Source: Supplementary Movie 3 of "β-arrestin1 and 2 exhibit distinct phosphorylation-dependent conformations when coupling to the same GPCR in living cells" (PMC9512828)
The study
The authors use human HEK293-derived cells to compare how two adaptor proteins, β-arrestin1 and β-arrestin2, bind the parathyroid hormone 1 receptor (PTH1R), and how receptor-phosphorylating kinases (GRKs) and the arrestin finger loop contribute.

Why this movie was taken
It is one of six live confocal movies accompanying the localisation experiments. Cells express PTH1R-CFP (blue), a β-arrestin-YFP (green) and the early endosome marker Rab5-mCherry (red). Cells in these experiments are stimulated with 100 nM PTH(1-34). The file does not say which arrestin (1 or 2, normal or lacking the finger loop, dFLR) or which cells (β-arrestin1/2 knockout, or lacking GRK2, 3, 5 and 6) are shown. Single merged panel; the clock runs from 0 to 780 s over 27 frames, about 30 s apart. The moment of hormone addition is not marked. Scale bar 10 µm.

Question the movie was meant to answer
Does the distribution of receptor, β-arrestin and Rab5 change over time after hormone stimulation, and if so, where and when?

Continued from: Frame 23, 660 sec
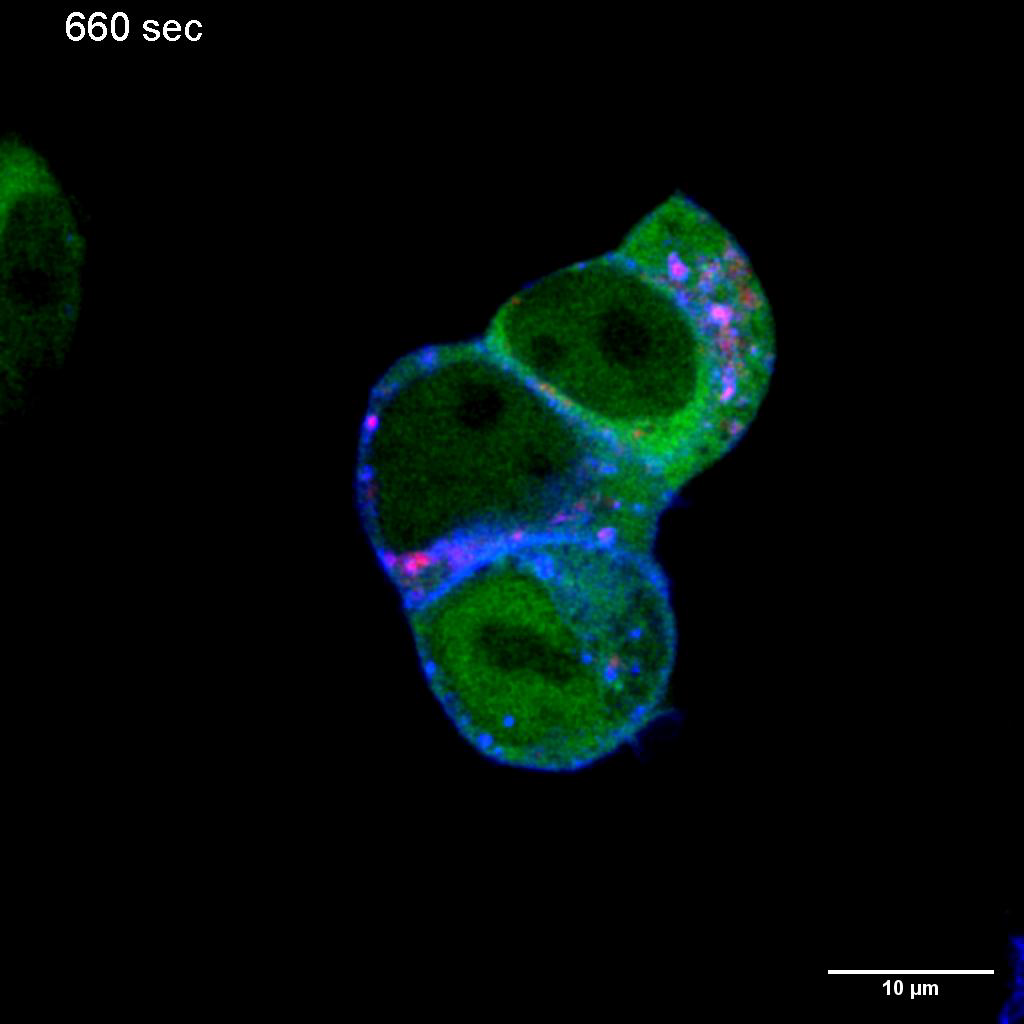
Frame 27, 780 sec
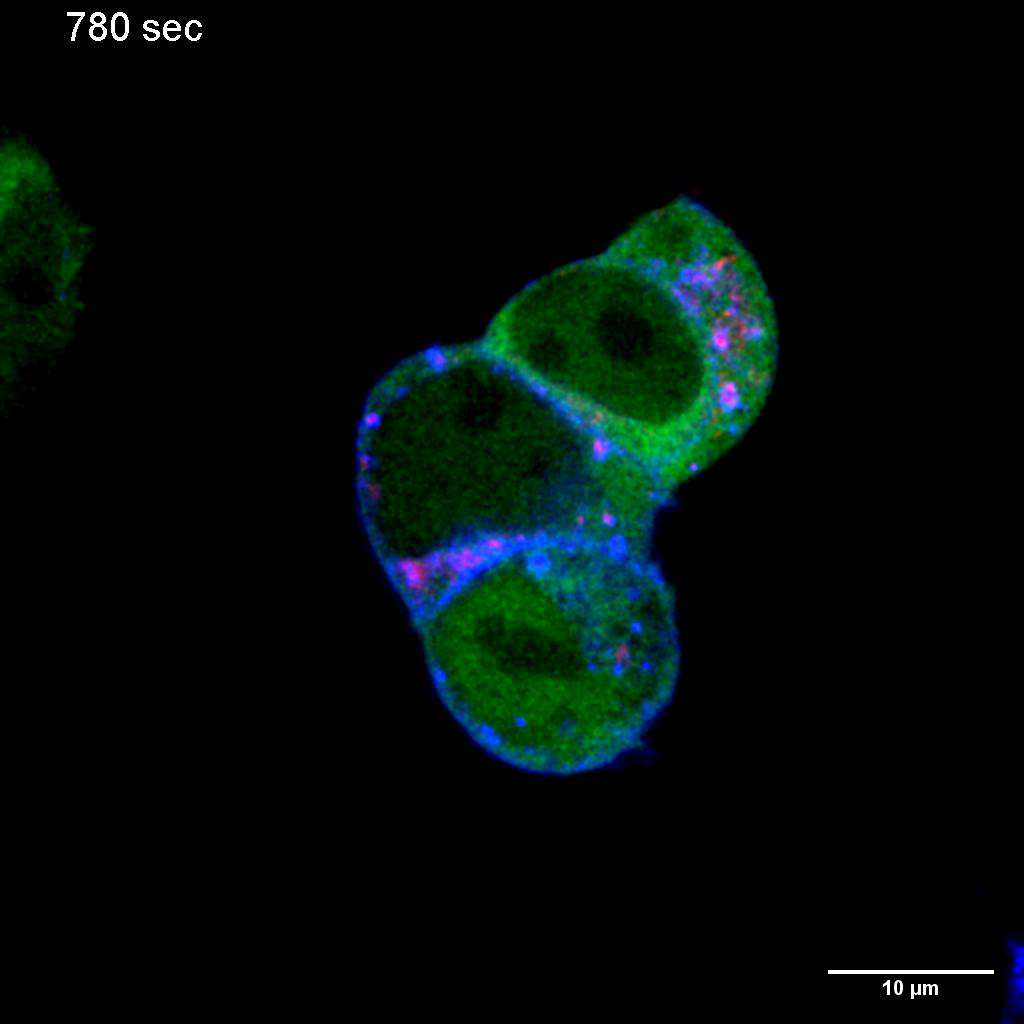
PTH1R and Rab5 compartments keep exchanging places to the end of the movie, and β-arrestin still forms no lasting membrane rim or endosomal puncta. In the crescent, PTH1R-Rab5 spots regroup from frame to frame, leaving two prominent ones beside the nucleus by 780 s. A similar spot appears at 750 s near the left cell's boundary with its upper neighbour, with one farther along that boundary at 780 s, perhaps the same motile endosome. In the lowest cell, the receptor patch near the contact is a rounded, persistent and increasingly ring-like compartment without obvious Rab5, possibly an enlarged later endosome or other vacuole. This cell's arrestin-rich dot fades after 690 s, again without joining the receptor vesicles.

Overall, receptor traffic continues while much PTH1R stays on the membrane. In all five of the paper's other movies, on the same clock, arrestin gathers at the membrane, though weakly in one, so a late hormone addition here is unlikely but not excluded. The missing response fits very weak arrestin binding. In other work, recruitment of both β-arrestins to PTH1R falls strongly without GRK2, 3, 5 and 6 (PMC8795447), so cells lacking GRKs and expressing β-arrestin1, which the nuclear signal suggests, are my best guess. Nothing in this movie confirms it.

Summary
PTH-bound PTH1R is phosphorylated by GRKs. In other work, β-arrestin then docks on its tail, helps internalise it and can accompany it into Rab5 endosomes. At 0 s, PTH1R lines the surface and also sits in a pool beside the nucleus, where Rab5 already overlaps it, while β-arrestin fills cytosol and nuclei. From 0 to 90 s the middle cell rounds up and the concave edge relaxes, probably for mechanical reasons. PTH1R and Rab5 compartments become more separate by 90–300 s. Beaded receptor appears along the left cell's edge by 300–420 s, and larger PTH1R-Rab5 spots stand out in the crescent at 540 and 780 s. These compartments keep moving and regrouping, as endosomes do, with some focal drift contributing. Much PTH1R stays on the membrane. β-arrestin never gathers clearly on either pool; its few small dots, some present from the first frame, lack clear PTH1R or Rab5. β-arrestin dims by nearly half, but the receptor-poor neighbour dims about as much, so this is probably mostly bleaching.

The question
The movie answers partly. PTH1R and Rab5 do redistribute: compare 0 and 90 s with 300, 540 and 780 s. In the left cell, the part of the Rab5 spots overlapping PTH1R rises from about a third to about half by 270–540 s; in the crescent it is already about half at 30 s and changes little. This fits modest receptor uptake into early endosomes, but overlap exists at 0 s and focus drifts, so new uptake is not proven. β-arrestin shows no clear move to membrane or endosomes through 780 s. In all five of the paper's other movies arrestin does gather at the membrane, in some by 30 s on the same clock, so this absence probably reflects weak binding rather than late hormone. Loss of GRK2, 3, 5 and 6 strongly reduces recruitment of both β-arrestins to PTH1R in other work (PMC8795447), and nuclear arrestin suggests β-arrestin1. A GRK-deficient cell with β-arrestin1 is therefore a reasonable guess, but the file names neither.

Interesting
1. At 0 s a sharp receptor-lined boundary separates the middle nucleus and its cytosol from the crescent, with slightly to moderately less arrestin on the crescent side. The arrestin step is gone by 90 s and the boundary has blurred by 180–300 s. The gap between boundary and nucleus argues against nuclear envelope. It may be a tilted cell contact or a membrane fold leaving focus, or, less likely, two cells fusing. Confidence is low. Z-stacks and photobleaching across the boundary would test this.

2. In the lowest cell, arrestin at the receptor-lined free edge hardly falls over the first 300 s while the cytosol just beneath falls by over 40%, more than bleaching explains; the nucleus and the receptor-rich cytosol beside it dim in parallel through the movie. Weak, diffuse membrane binding is possible, but a thinner cell edge in the section would look similar. The difference is measurable, its cause uncertain. Total-internal-reflection or ratio imaging with and without PTH would help.

3. The lowest cell forms a ring-like PTH1R compartment without obvious Rab5 by 780 s. It may be a late endosome or vacuole; confidence is moderate to low. Rab7 or LAMP1 labelling and surface-labelled receptor would identify it.

